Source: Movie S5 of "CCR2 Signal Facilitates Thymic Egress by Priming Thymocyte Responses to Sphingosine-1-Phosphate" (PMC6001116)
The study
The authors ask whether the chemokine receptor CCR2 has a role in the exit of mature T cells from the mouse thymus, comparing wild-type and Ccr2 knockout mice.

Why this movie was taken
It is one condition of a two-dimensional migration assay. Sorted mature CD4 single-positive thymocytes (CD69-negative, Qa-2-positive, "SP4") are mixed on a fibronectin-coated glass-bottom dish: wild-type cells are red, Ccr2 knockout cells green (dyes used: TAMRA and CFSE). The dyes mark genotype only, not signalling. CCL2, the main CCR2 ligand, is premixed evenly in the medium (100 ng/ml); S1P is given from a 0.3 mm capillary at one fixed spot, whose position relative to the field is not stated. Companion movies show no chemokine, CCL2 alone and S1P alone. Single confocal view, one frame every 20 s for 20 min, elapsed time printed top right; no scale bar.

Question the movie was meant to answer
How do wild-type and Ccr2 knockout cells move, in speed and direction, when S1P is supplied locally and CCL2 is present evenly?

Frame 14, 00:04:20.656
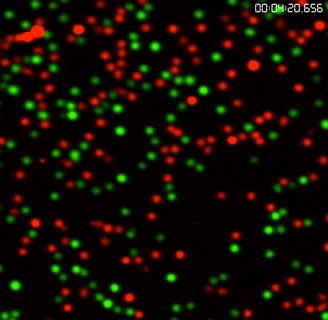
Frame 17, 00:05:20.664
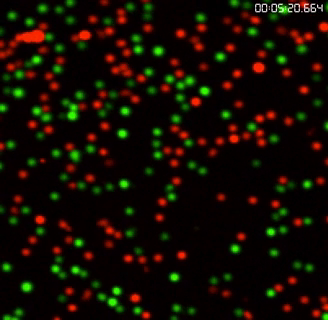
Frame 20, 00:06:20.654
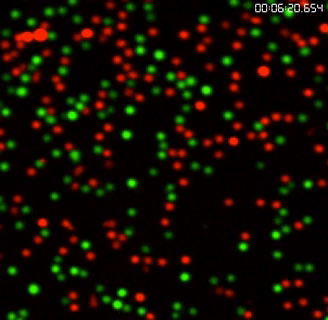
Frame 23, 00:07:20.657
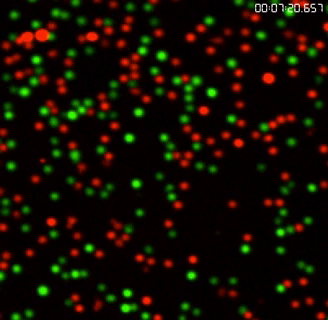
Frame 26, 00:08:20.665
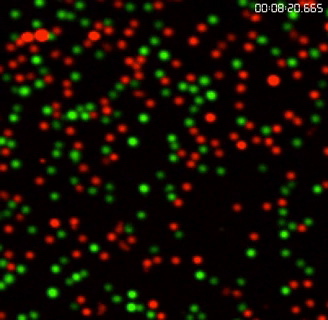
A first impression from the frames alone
Bright knockouts abruptly lose most of their CFSE signal, one cell at a time. Seen: about sixteen bright knockouts fall to roughly a third to a half of their signal within one 20 s interval and stay dim, compact and round, while touching neighbours keep their brightness. No wild-type cell clearly does this, and the same measurement found none among knockouts in the companion movies. Known: CFSE binds proteins covalently and is lost from lysed target cells; fluorescein also dims at low pH. Inference: membrane rupture, sudden cytosolic acidification or light damage in heavily dyed cells. Genotype and dye are confounded, so this cannot be called a CCR2 effect, and CFSE does not report S1P or CCL2 signalling.

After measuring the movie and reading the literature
Brightly dyed knockout cells suddenly lose their dye
In one dish, 17 of 170 tracked green-dyed knockout thymocytes, and none of 188 red wild-type ones, abruptly lost about two thirds of their displayed dye signal; a failed outer membrane is the likeliest cause but was not tested.

What is missing comes first. No death dye, pH-insensitive label, dye swap, laser series or second dish exists for these cells, so the cause of the change is untested. What is seen is solid. In this dish 17 of 170 green (CFSE, Ccr2 knockout) tracks, and 0 of 188 red wild-type tracks, lose most of their displayed signal between frames 13 and 57, nearly all of it in one 20 s interval. The median remainder is 0.32 and never recovers while followed. The remnant is compact and touching neighbours are unchanged. None of three comparable dishes shows it, although planted drops are found there. The slice movie cannot test it.

Bright cells are hit most: 12 of 28 above 180 against 5 of 142 others. Event cells were also already slower than matched bright cells before the drop (p=0.003), and three or four dimmed slowly first. Together these suggest cells that were unwell and heavily dyed, whose membranes then failed. That is inference, at about 65%. Acidification of intact cells is the main rival: it would spare TAMRA and explain why motion does not change at the drop. The claim stops at bright green cells in one dish. It cannot be made a CCR2, S1P or CCL2 effect, since genotype equals dye and there is one dish per condition, and the red dye may be retained differently.

A cautious consequence concerns the assay. After the drop 13 of 17 cells still travel with their neighbours, as 14 of 17 did before, at a velocity not distinguishable from other dim green cells (0.78 v 0.87, p=0.30), and their flow-corrected wandering is not reduced. If these cells are ruptured, part of the displacement in Figure 4D,E would be passive carriage. Against this, bright intact cells outpaced the event cells beforehand, and cells that only dimmed would behave the same way. A bead or dead-cell control would decide it; this does not refute the paper.

The paper passages and figures that show this experiment neither mention nor plot the loss; Figure S2 reports no genotype difference in Annexin V in fresh cells. The phenomenon is familiar: sudden cytosolic-dye loss marks single-thymocyte death in PMC3660248. What remains new is this unreported instance and its brightness dependence. I class it as a new case of a known kind, of modest interest, mainly as a viability warning for one dish.

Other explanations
1. Abrupt acidification of intact cells, quenching fluorescein but not TAMRA (about 15%). For: green-only; motion unchanged at the drop. Against: needs a deep lasting pH fall within 20 s and no recovery; untested. 2. Dye destruction by light without rupture (about 5%). For: brightness dependence. Against: one step, neighbours unchanged. Light triggering rupture remains compatible with the main reading; exposure settings unknown. 3. Focus or detachment (about 3%). Against: no broadening, no recovery, 0 of 188 red tracks. 4. Doublets, tracking swap, codec, saturation (about 2%). Against: montage of all 17 shows no departing bright partner; events unsynchronised. 5. Another cause, including CCR2 loss or S1P plus CCL2 acting on knockout cells (about 10%): not separable, as genotype equals dye and there is one dish. Annexin V does not differ in fresh wild-type and knockout CD4+Qa-2+ cells (Figure S2), which does not test this dish. Methods name 5(6)-TAMRA without a stated reactive ester, so red cells might rupture without a visible step.

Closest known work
Nearest: PMC3660248 (opened). Thymocytes double-labelled with SNARF and Hoechst; a sudden rise in the Hoechst/SNARF ratio marks loss of membrane integrity. Same: abrupt cytosolic-dye loss in single thymocytes. Different: negative selection in slices with a second dye. Left as new: only the instance, an unreported one-colour CFSE step in 17 of 170 green tracks of one chemotaxis dish, its brightness dependence, and movement continuing after it. Others opened: PMC8720079, dextran influx and efflux in secondary necrosis of L929 cells, population measurement; PMC4619620, calcein release and dim lysed targets, cites a CFSE lysis assay; PMC6446909, toxicity of some division dyes at high dose, CFSE normally well retained; PMC5562680, nothing relevant in passages read.

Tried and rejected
Rejected: defocus, spread to or killing by contacts, spatial focus, gradual bleaching, missed red or companion events (planted drops), motility stop at the drop. Corrected from my first draft: I had set aside the slower movement of event cells before the drop because controls were repeated; a time-matched resampling with one draw per event keeps it (p=0.003 for velocity along neighbours, p=0.009 for speed), so it now stands. Also corrected: the brightness test is now per cell, since cell-minutes repeat cells. Tried without use: S1. Ten literature searches; absence from print beyond them is not shown.

